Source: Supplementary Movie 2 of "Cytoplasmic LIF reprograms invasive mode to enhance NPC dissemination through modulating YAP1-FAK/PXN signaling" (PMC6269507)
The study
The authors used TALEN gene editing in the human nasopharyngeal carcinoma line BM1 to make clones with altered LIF, and compared how the cells move and invade. The cLIF clone has mutations in the LIF signal peptide region, intended to keep the protein inside the cell; the LIF+/- clone has lost the initiating codon in one allele; wild-type cells are the parental line.

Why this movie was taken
It is one of three matching time-lapse films of wound-healing assays (Movie 1 wild type, Movie 2 cLIF, Movie 3 LIF+/-). This one shows cLIF cells only. A single panel of grey transmitted-light images, with no fluorescent marker, shows a cell-free gap between two cell sheets, at left and right. The file has 430 frames; the interval is not stated, and the printed clock is hard to read. The bar in the frame is labelled '100 pixel'; the related figure gives scale bars of 100 µm.

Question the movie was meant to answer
How do cLIF cells migrate when facing an open gap?

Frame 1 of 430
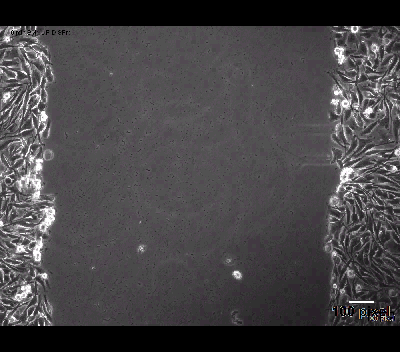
Two sheets of cLIF nasopharyngeal carcinoma cells face each other across bare substrate, and the experiment asks how they will move into it. In other migrating cells, a free edge breaks the symmetry of contact: Rac- and Arp2/3-driven actin pushes a lamellipodium into the open space, integrin adhesions grip the substrate, and myosin II pulls the rear forward. Cell-cell junctions decide whether cells advance as a sheet or peel off singly. Secreted LIF normally binds LIFR-gp130 on the cell surface and signals through JAK-STAT3; the signal-peptide mutation is meant to retain LIF inside, so this clone tests how cells move when that balance is shifted. Nothing here reports LIF itself.

At this moment the sheets have barely begun to respond, if at all. Both margins are nearly straight, and the gap, many cell lengths wide, holds only a few isolated round bodies. The cells behind are crowded and mostly spindle-shaped, locally aligned but without a shared heading toward the gap, and no broad lamellipodia are evident. Phase-bright rounded cells cluster along the margins, especially the left; they are probably loosely attached or damaged when the gap was made, though some could be dividing.

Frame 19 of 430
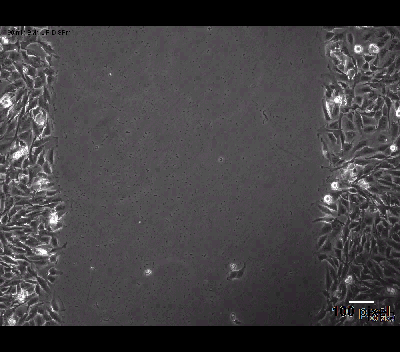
The cLIF cells are recovering from gap-making and taking their first steps into the open space. Most of the rounded cells crowding the left margin lose their bright outline early in the interval, leaving spindle cells at the edge. Some probably re-attached and flattened, though others may have detached. Re-spreading is clearest in one isolated round cell in the gap: it flattens within the first few frames, then extends tapered processes, so it was alive and could grip the substrate through new adhesions. A neighbouring round body stays round, and another merely shifts position without spreading.

Both margins then creep forward, by roughly a cell width at most, and become ragged as edge cells push narrow, pointed protrusions into the gap. Actin-driven extension probably outpaces translocation of the cell bodies so far. Cells stay connected to the sheets rather than breaking away. Many edge cells still lie parallel to the margin, suggesting that polarity toward the gap is local and incomplete.

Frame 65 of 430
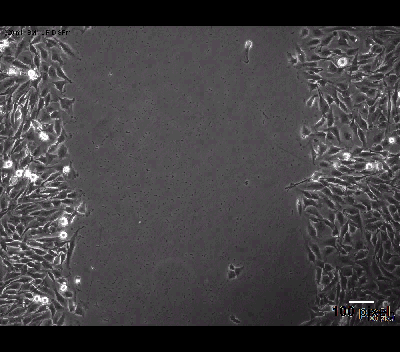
Both cLIF sheets are now translocating as well as extending protrusions: the margins advance steadily, each by a little under one cell length, so cell bodies are following the processes seen earlier. They advance mainly as loose, ragged fronts of spindle cells. On the right, a narrow cell reaches well ahead of its neighbours at the end of a stream aligned toward the gap, which suggests local guidance by aligned neighbours. On the left, a long cell still lies along the edge, so polarization remains uneven. The lower right sheet also loosens as its cells flatten and spread, probably easing crowding as the front moves.

One isolated cell enters from beyond the top of the view and moves along the gap with its thin process leading, showing that single-cell motility is possible; its origin is unseen. The free round body in the gap drifts faster and faster along it and out of view, so it was never gripping the substrate. Another round body appears abruptly just off the lower left margin around frame 55 and stays there, probably settling from the medium. Paired bright, rounded cells within both sheets are probably dividing, so proliferation may contribute to the advance.

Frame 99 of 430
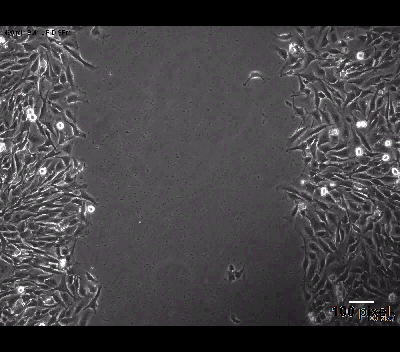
Both cLIF sheets keep advancing as loose, tapered fronts, by up to about a cell length where spindle cells point into the gap and by less where they lie along the margin. Leadership proves temporary: the right-hand leader rounds up within a frame or two while its long process still reaches ahead, then the process collapses into a small bright bead. The body lengthens and turns irregular about 15 frames later and loses its brightness by about frame 90, as narrow neighbours from the same stream take over the tip. The stream's alignment therefore probably guides the advance more than any fixed leader does.

Rounding also interrupts migration elsewhere at the edges. One left-edge cell stays round, becomes irregular and then flattens; another draws in and is still round. In-place rounding and re-spreading favours mitosis, in which adhesions are remodelled and cortical tension rises (PMC7423972, PMC10104879), over death, though daughters are not clearly resolved. The round body off the lower left margin flattens and joins the edge, so it was a living cell.

The lone cell near the top moves along the gap, retracts its leading process, then stalls as a broad crescent between two side processes, probably repolarizing. The branched cell lower down reshapes its processes without travelling, so adhesion and protrusion alone do not ensure net migration.

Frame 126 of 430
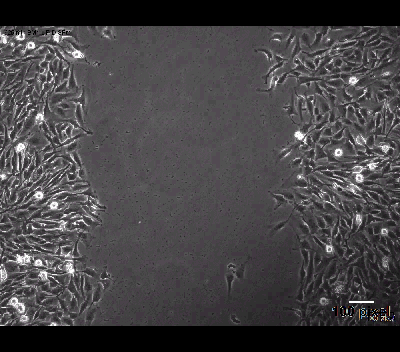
Division now visibly shapes the cLIF front. Just behind the right margin, two cells round up, lengthen or double in outline, then flatten back among their neighbours within roughly 20 frames. The left-edge cell that was still round earlier does the same, leaving narrow cells pointing into the gap. This sequence strengthens the case for mitosis and shows that rounding only pauses migration. One right-edge cell, however, stays round almost throughout, so delayed mitosis or damage remains possible.

Leadership turns over again: the long cell at the upper left edge extends, then abruptly rounds back, leaving a thin strand and a small tip remnant, probably still-adherent membrane. The right front advances most near the top, by about a cell length. There the lone cell contracts, drifts toward the sheet and meets advancing spindle cells, so isolation was temporary. Lower down, a right-edge cell reaches out on a thin trailing process, suggesting weak cohesion. The "branched cell" in the gap now looks more like a small cluster.

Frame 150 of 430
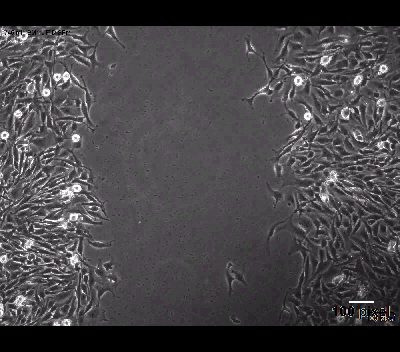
The right cLIF sheet now advances as a branched chain. Near the top, spindle cells stay joined tip to tip by thin processes while the chain's lower arm extends up to about a cell length further into the gap. The once-isolated cell has probably become part of this lower arm, whereas a curved cell from the sheet's own upper corner forms the upper end, so loose cohesion lets a newcomer join and stretch ahead without fully separating. Lower down, the cell with the trailing process mostly bends along the margin and gains little ground. The left front gains on average about as much as the right, roughly a third of a cell length, with spindle cells at its lower edge sliding out. A separate spindle also reaches into the gap from beyond the top, just ahead of the left sheet.

The right-edge cell that had stayed round dims and flattens among spindle neighbours within about 12 frames, making death unlikely and fitting slow mitosis. Two others round up near that front and remain round.

The rounded cell at the upper left edge flattens too. Its tip remnant separates and moves away from the sheet, so it was not simply fixed membrane; it may be a crawling cytoplasmic fragment or drifting debris. The gap cluster reshapes without travelling.

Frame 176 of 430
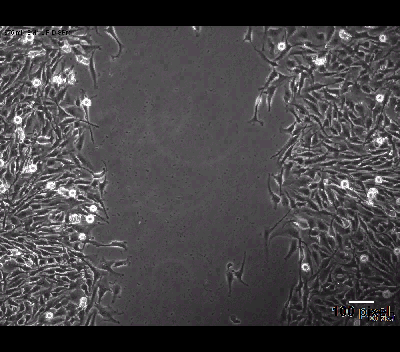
The cLIF cells keep extending and turning at the front, but this only partly becomes net closure. The right-hand chain swings its lower arm from pointing across the gap to hanging along its own margin, with its tip drawn slightly back. Lasting tip-to-tip contacts therefore do not fix a heading; adhesions at the tip probably let go while new protrusions gripped lower down. The lower left front gains most, as separate spindle cells slide out by up to about half a cell length. Above them, a leading cell spreads sideways along the edge into a T shape, so its polarity is divided.

The two rounded right-front cells lengthen or double in outline and flatten, again fitting mitosis, and the rounded left-edge cell also re-flattens. Next to it, a long edge cell rounds abruptly late in the interval but keeps thin processes above and below, probably retraction fibres preserving its footholds. The gap cluster extends a process without travelling.

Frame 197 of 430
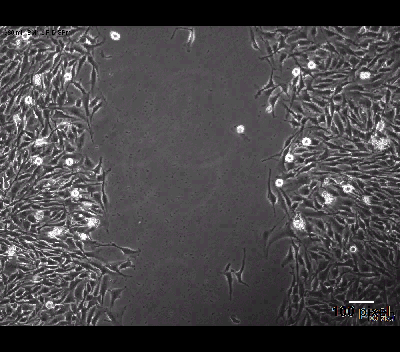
Cohesion in the right-hand cLIF chain now fails. Its lowest cell, probably the once-isolated cell that had joined it, loses the link to its neighbours and crawls into the gap as a free spindle, moving about a cell length from them before rounding abruptly with a thin strand behind, probably a retraction fibre. Earlier I read the chain as stretching without fully separating, but its contacts are evidently breakable. Without its leader, the rest of the chain sits closer to the sheet. The spindle reaching in from beyond the top, just ahead of the left sheet, draws in its long process and rounds up midway, staying round with no visible contact; mitosis is likely in both, but no daughters are visible yet.

Several right-edge cells round up in quick succession, so this front gains little while they hold station. The left-edge cell that kept its processes gives way to narrow, flattened cells at the same site, fitting completed division along preserved footholds. The lower left front again advances, by about half a cell length, as separate pointed cells. Another lone cell enters from beyond the top of the view, while the gap cluster still does not travel.

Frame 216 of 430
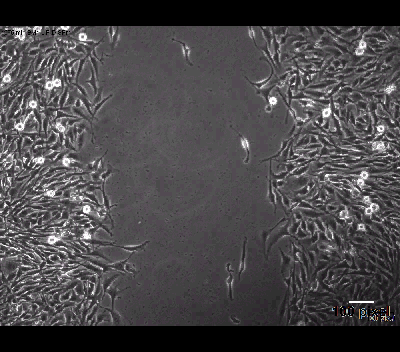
The cLIF cells that had rounded now resume spreading, and this again fits division more than death. The free cell in the gap starts lengthening almost at once, then extends tapered processes at both ends along roughly the axis of its earlier strand, suggesting reuse of old footholds. Separate daughters are not clear there, so transient retraction remains possible. The detached upper-left cell gives way to narrow flattened cells, probably daughters. The three bright right-edge cells also flatten into the front, while doublets deeper in both sheets suggest recent cytokinesis. Another cell, at the base of the right-hand chain, rounds midway and stays round.

Net closure remains small. The chain's tip cell spreads a curved arm only slightly farther into the gap, and the lower-left leader mostly tilts its tip. In the gap cluster, two cells lose their visible link and one shifts slightly along the gap, again showing weak cohesion. The lone cell from beyond the top moves fully into view with a process behind it, so free cells travel along the gap as well as across it.

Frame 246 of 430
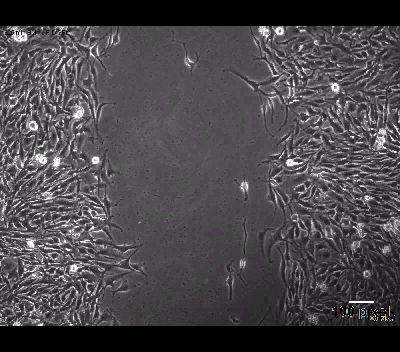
Single cLIF cells in the gap are still moving, but mostly along it. The free spindle near the right sheet slides down the gap by roughly a cell length, drawing in its processes as it goes. It becomes compact about two-thirds of the way through, then puts out short new ones. It still appears to be one cell, so its earlier rounding was more likely a contraction than the division I favoured. Contractile shortening followed by renewed protrusion probably drives this stop-and-go movement. The lone upper cell barely travels, still held by a long thin process, while one cell of the gap cluster stretches without clear body movement.

At the base of the right-hand chain, the rounded cell lengthens, then gives way to narrow, parallel cells, probably daughters, pointing along the margin. Later, the chain's tip cell straightens its curved arm and reaches about half a cell length farther across. The left front gains little: its leader draws back slightly as cells below spread. New rounding at both edges has no outcome yet.

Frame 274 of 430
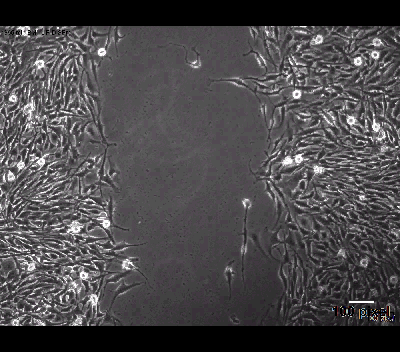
The cLIF sheets are cycling between spreading and rounding, so much of the front holds station while dividing. At the lower left, a branched cell just behind the front rounds within about two frames and drops the side process that joined it to the leader above. The pointed cell directly ahead of it stays extended throughout, as does that leader, so rounding removes a follower rather than the reach of the front. The rounded cell later turns irregular, but no daughters are resolved. The earlier rounded left-edge cell flattens, and a right-edge one becomes two adjacent bright bodies, strong evidence of division. Other edge cells have newly rounded.

The right-hand chain gains the most: its tip cell swings to point straight across and reaches up to about half a cell length farther, with narrow cells aligned behind it. This realignment probably lets their traction act in the same direction.

In the gap, the free spindle meets the long process of a cluster cell, briefly elongates, then rounds at that contact. The two bodies then draw closer: the spindle shifts along the process, and the cluster cell moves about half a cell length toward it as the process shortens. Loose cells can therefore reconnect, and the contact may carry a pull, though guidance alone is not excluded. The upper lone cell broadens between its processes with little travel. Lower on the right edge, a broad cell narrows and edges into the gap.

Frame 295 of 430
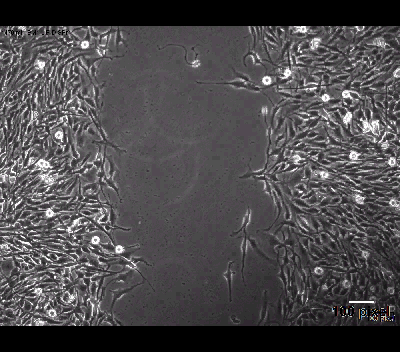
The cLIF cells keep pausing to divide while neighbours hold or extend the front. Behind the right-hand chain, a rounded cell doubles, lengthens, then gives way to two narrow parallel bodies pointing toward the gap, a clear mitotic sequence. A chain cell close behind the leader then rounds late, yet the tip still thins and reaches up to about half a cell length farther, so extension does not need that follower to stay spread. At the lower left, the irregular branched cell flattens early among pointed processes. Late in the interval the long leader just above it rounds within about two frames, leaving only a thin, shrinking process ahead, so this edge gains little.

Midway down the right edge, a cell at the head of converging streams turns its process outward and becomes a new leader.

In the gap, the free spindle re-lengthens quickly and sends a long, thin process toward the right sheet, then loses it late as its body sits slightly lower against the cluster cell. The probe probably never gained lasting grip. Another spindle enters along the gap from beyond the bottom of the view, while the upper lone cell barely travels.

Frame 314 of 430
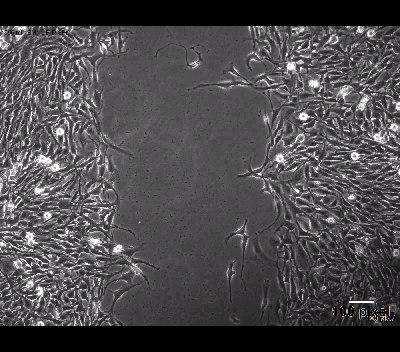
The chain's follower completes division without breaking the right-hand cLIF front. The cell that had just rounded lengthens, becomes a bright doublet and flattens into narrow cells within about 19 frames. The chain tip draws back slightly while it divides, then reaches out again as the likely daughters re-spread, ending up to about half a cell length ahead of its starting point as the leader's body shifts forward. Its rear grip or tension may have weakened during mitosis, though the timing alone cannot show that.

Division remains staggered behind the right margin: one cell doubles and flattens early, a neighbour rounds and then doubles late, and a spindle behind the midway leader rounds within a few frames and stays round. That leader gains little ground. At the lower left, two rounded edge cells become irregular late, probably starting to divide or re-spread, while nearby processes extend slightly.

In the gap, the free spindle, still pressed against the upper cluster cell, pulls its body toward its own side arm and shifts slightly down, so the two overlap as one triangular outline. The lower cluster cell stays put, and the upper lone cell dims and flattens without travelling.

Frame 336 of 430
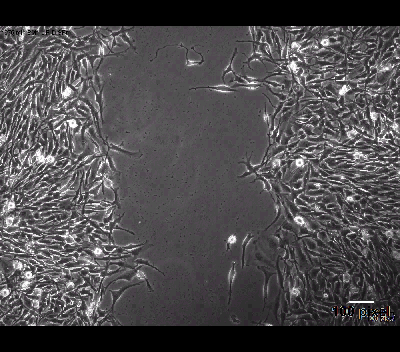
The small cLIF cluster in the gap comes apart, again showing how weakly these cells hold together. The triangular outline at its top separates into the curved free spindle, which had come from the right-hand chain, and the narrow cluster cell it overlapped. The free spindle then draws in its arms and rounds within about seven frames, leaving a short tail, perhaps a retraction fibre. It may be entering mitosis or only contracting, as the same cell did after it left the chain; the lowest spindle barely moves now.

Division keeps turning over behind the right margin. The cell behind the midway leader lengthens into an irregular bright pair, then dims, while a neighbour rounds anew. Another rounded cell higher up doubles and flattens. Meanwhile the leader splays its process into several short prongs, so competing protrusions probably explain its lack of advance.

The chain's tip retracts slightly as an upper branch cell extends along the gap. On the left, two leaders reach only slightly farther, and closure remains slow.

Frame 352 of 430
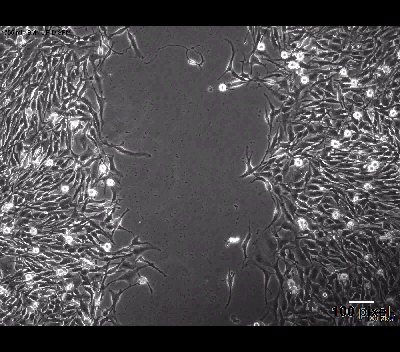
Mitotic rounding now spreads through both cLIF sheets and takes out the right-hand chain's leader. Within about three frames its cell body rounds in place, and the thin process ahead then shortens over the next ten or so frames until only a tiny detached fragment remains. The process was probably a retraction fibre whose grip failed. No daughters are visible yet, but the chain loses most of its forward reach.

The curved gap cell that had rounded stays spherical, then lengthens into a bright doublet in the last few frames. That favours division over mere contraction, so a cell without sheet contact can still divide. Many more cells round in both sheets, clustering at the upper right and mid-left edge. Their cycles may be partly synchronized, though stress could also contribute.

The midway leader keeps fewer prongs but gains no ground. Two left-hand leaders reach up to about half a cell length farther, and an upper-left spindle extends close to the lone cell's long process.

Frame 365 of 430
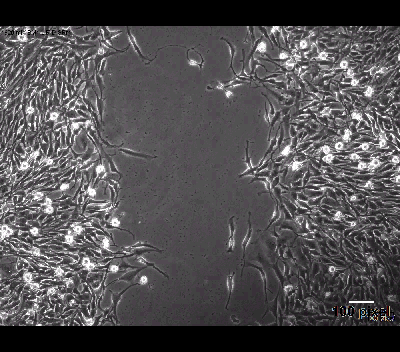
The right-hand chain's cLIF leader completes division and immediately begins restoring the lost reach, so mitosis only interrupts its lead. It stays spherical for several frames, then splits into two bright bodies. By the end one daughter has flattened and sent a process back to the tiny fragment left ahead, while the other stays bright and compact. I called that fragment detached, but it may have remained tethered by a fine retraction fibre, which could guide re-spreading.

The doublet in the gap resolves into narrow spindle bodies, confirming division without sheet contact. They lengthen along the gap, parallel to their neighbour, so they add cells without crossing.

Behind the midway leader, one cell rounds early and later lengthens, while its neighbour doubles; the leader itself barely moves. Rounding flares deeper in the right sheet as several cells at its upper edge flatten. On the left, edge cells round anew, one leaving a thin process, while the mid-left leader advances only slightly.

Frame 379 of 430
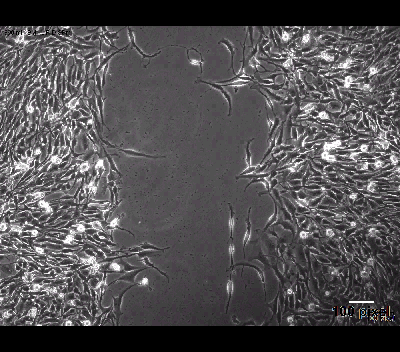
Newly divided cLIF cells now turn their spreading into forward reach at the right-hand chain. The leader's compact daughter lengthens within about two frames, then flattens into a long curved spindle beside its sister. Both converge on the leading foothold, and the shared tip ends almost half a cell length farther into the gap. Division therefore gives the chain two leading cells, although the second arm hangs partly back along the gap.

The daughters born in the gap slide past each other until they lie end to end and meet the spindle below, forming a tip-to-tip file, while the curved neighbour extends a process to the same point. Weak contacts thus break and re-form easily, but this file still runs along the gap. It did not inherit that direction from the division, because the two halves first lay across the gap and the daughters turned afterward; guidance by the substrate or by neighbours is more likely.

Behind the midway leader, both rounded cells flatten, yet the leader gains little. Rounded cells deeper in the right sheet become tight bright pairs. On the left, the mid-left leader extends by about a third of a cell length, and an upper spindle appears to reach the lone cell's long process.

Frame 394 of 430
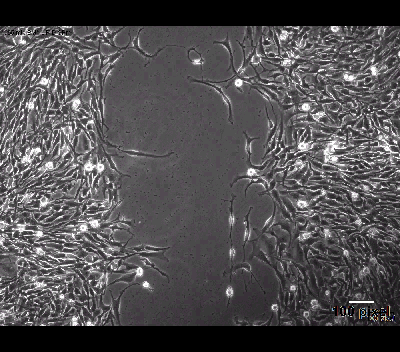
The burst of rounding among the cLIF cells now subsides inside both sheets as many bright cells flatten back among their neighbours, which argues for a partly synchronized round of division over lasting damage. At the front, however, rounding reaches cells in key positions. Within about five frames the bright spindle at the hub of the right-hand chain becomes spherical, as does the midway leader; both stay round, probably in mitosis, with no daughters yet. Their neighbours keep extending: the chain's tip gains about a third of a cell length, and a curved process beside the midway leader reaches slightly farther.

On the lower left, a bright edge cell flattens by midway into narrow, forked processes pointing into the gap, while a nearby cell rounds only at the end. The mid-left leader again extends by about a third of a cell length.

In the gap, the file stays oriented lengthwise. Its top cell extends a forked tip, its lowest spindle shortens and rounds, and the curved neighbour draws in to a thin trailing arm, so these cells still do little to close the gap.

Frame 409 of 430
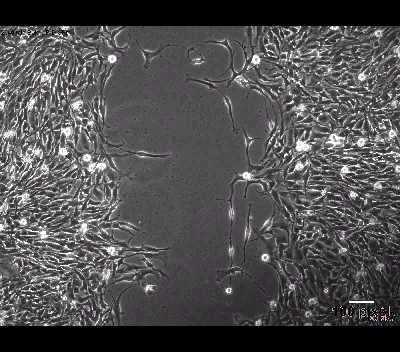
The cLIF file in the gap now appears to rejoin the right sheet: the curved process beside the midway leader bends down to meet the file's forked tip. Loose contacts thus re-form as readily as they break, making a longer but still mostly lengthwise chain. The leader stays bright and rounded, becoming slightly elongated late, with no daughters resolved. The right-hand chain's hub cell loses its spherical shape about midway and flattens by the end, which fits mitosis, while a neighbour rounds in turn. The chain's tip holds, and its hanging arm slides slightly farther along the gap.

The mid-left leader's body shifts forward while its tip gains nothing, probably because myosin-driven contraction pulls it toward an anchored front. Below, a narrow process extends about half a cell length as nearby rounded cells flatten. Other edge cells newly round on both sides.

The lowest file cell is now fully spherical, while the curved gap cell above it broadens a protrusion across the gap without clear translocation.

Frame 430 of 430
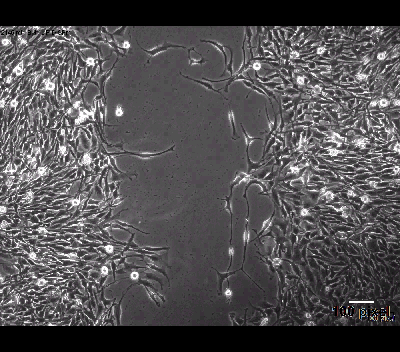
The cLIF cells end the film still breaking and remaking contacts and dividing at the front, with the gap open. The right-hand chain sheds its hanging arm: around frame 423 the link thins out, leaving a compact, isolated spindle slightly farther down the gap, while the chain's tip gains about a quarter of a cell length. Below, another spindle extends a process up to the sheet edge and stays joined to the curved gap cell, creating a second lengthwise strand.

The midway leader, long rounded, finally becomes irregular and flattens in the last frames, favouring mitosis. At the lower left, the bright edge cell gives way early to narrow bodies pointing into the gap, then a neighbour rounds. The mid-left leader barely advances. A bright round cell appears abruptly in the gap with no visible path from the sheet, so it probably settled from the medium.

Overall, these cells advance as loose, dividing streams with weak cohesion and uneven polarity; linking that to LIF needs the matching films.

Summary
The cLIF cells close the gap partially by crawling as loose streams while dividing. Actin-driven protrusion, adhesion and myosin contraction probably power each step, though none is labelled. The printed clock advances by 5 minutes per frame (60 at frame 13, about 2145 at frame 430), so the film covers about 36 hours. After limited movement by frame 19, cell bodies follow their protrusions from frames 19 to 65. By frame 150 the sheet-to-sheet gap has narrowed by about 30%, and by frame 274 by a little under half. The compact margins gain only a few per cent of the original width afterward, so about half is closed at the end. Individual streams and gap cells reach farther: counting them and the pockets they enclose, about a third of the original open area remains.

Leaders change repeatedly, contacts break and re-form (frames 176–216, 246–274, 314–336, 365–430), and rounding interrupts advance. Most resolved rounding fits mitosis. Rounded cells increase from about frame 331, peak near frames 361–370 at roughly twice their earlier level, and fall by about a quarter by frame 394 without returning to the earlier level. Isolated cells divide and form lengthwise strands without bridging the gap.

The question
The movie partly answers the question. It shows clearly how cLIF cells face a gap: they advance as ragged streams of spindle cells with weak, reversible contacts, temporary leaders and uneven polarity. Frames 19–150 show the main sheet advance, 99–197 show a lone cell probably joining the chain and leaving it again, and 246–430 show streams extending while the margins largely hold station. Single cells move, but often along the gap or not at all (frames 216–246, 365–430).

It cannot show by itself whether migration is faster, slower or less cohesive than normal. In the matching films, the wild-type and LIF+/- cells leave only about an eighth and a fifth of their starting open area in their last frames, less than the third left here. Those films have no readable clock and different frame counts, so this does not give relative speeds. The movie also does not show where LIF is or how it signals.

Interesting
First, a leader can divide and regain its lead. The right-hand leader rounds by frame 340, stays round for about 18 frames (90 minutes), divides by about 358, and both daughters reach its former foothold by 379; one is later shed into the gap. In other cells, retraction fibres guide spindle positioning and carry a memory of the earlier shape (PMC7614879), so they may preserve direction here. I am fairly sure of the sequence, less of the mechanism. Membrane and adhesion markers, with laser cutting of the fibres, could test it.

Second, cells in the gap repeatedly align along it, forming tip-to-tip strands (frames 365–430). The division axis does not explain the clearest case: the gap cell split across the gap (frames 349–356), and its daughters then turned along it. Contact guidance or substrate grooves left by gap-making remain possible. The pattern is clear but involves few cells. Repeating the assay in gaps made without scratching would separate these causes.

Third, the margins nearly stall after about frame 274 while division continues and the sheets look more crowded. Proliferation may fill the sheets more than it pushes the edge, or medium may become limiting. I am fairly sure of the stall, less of the cause. Nuclear tracking with and without a division inhibitor, and with refreshed medium, would test this.

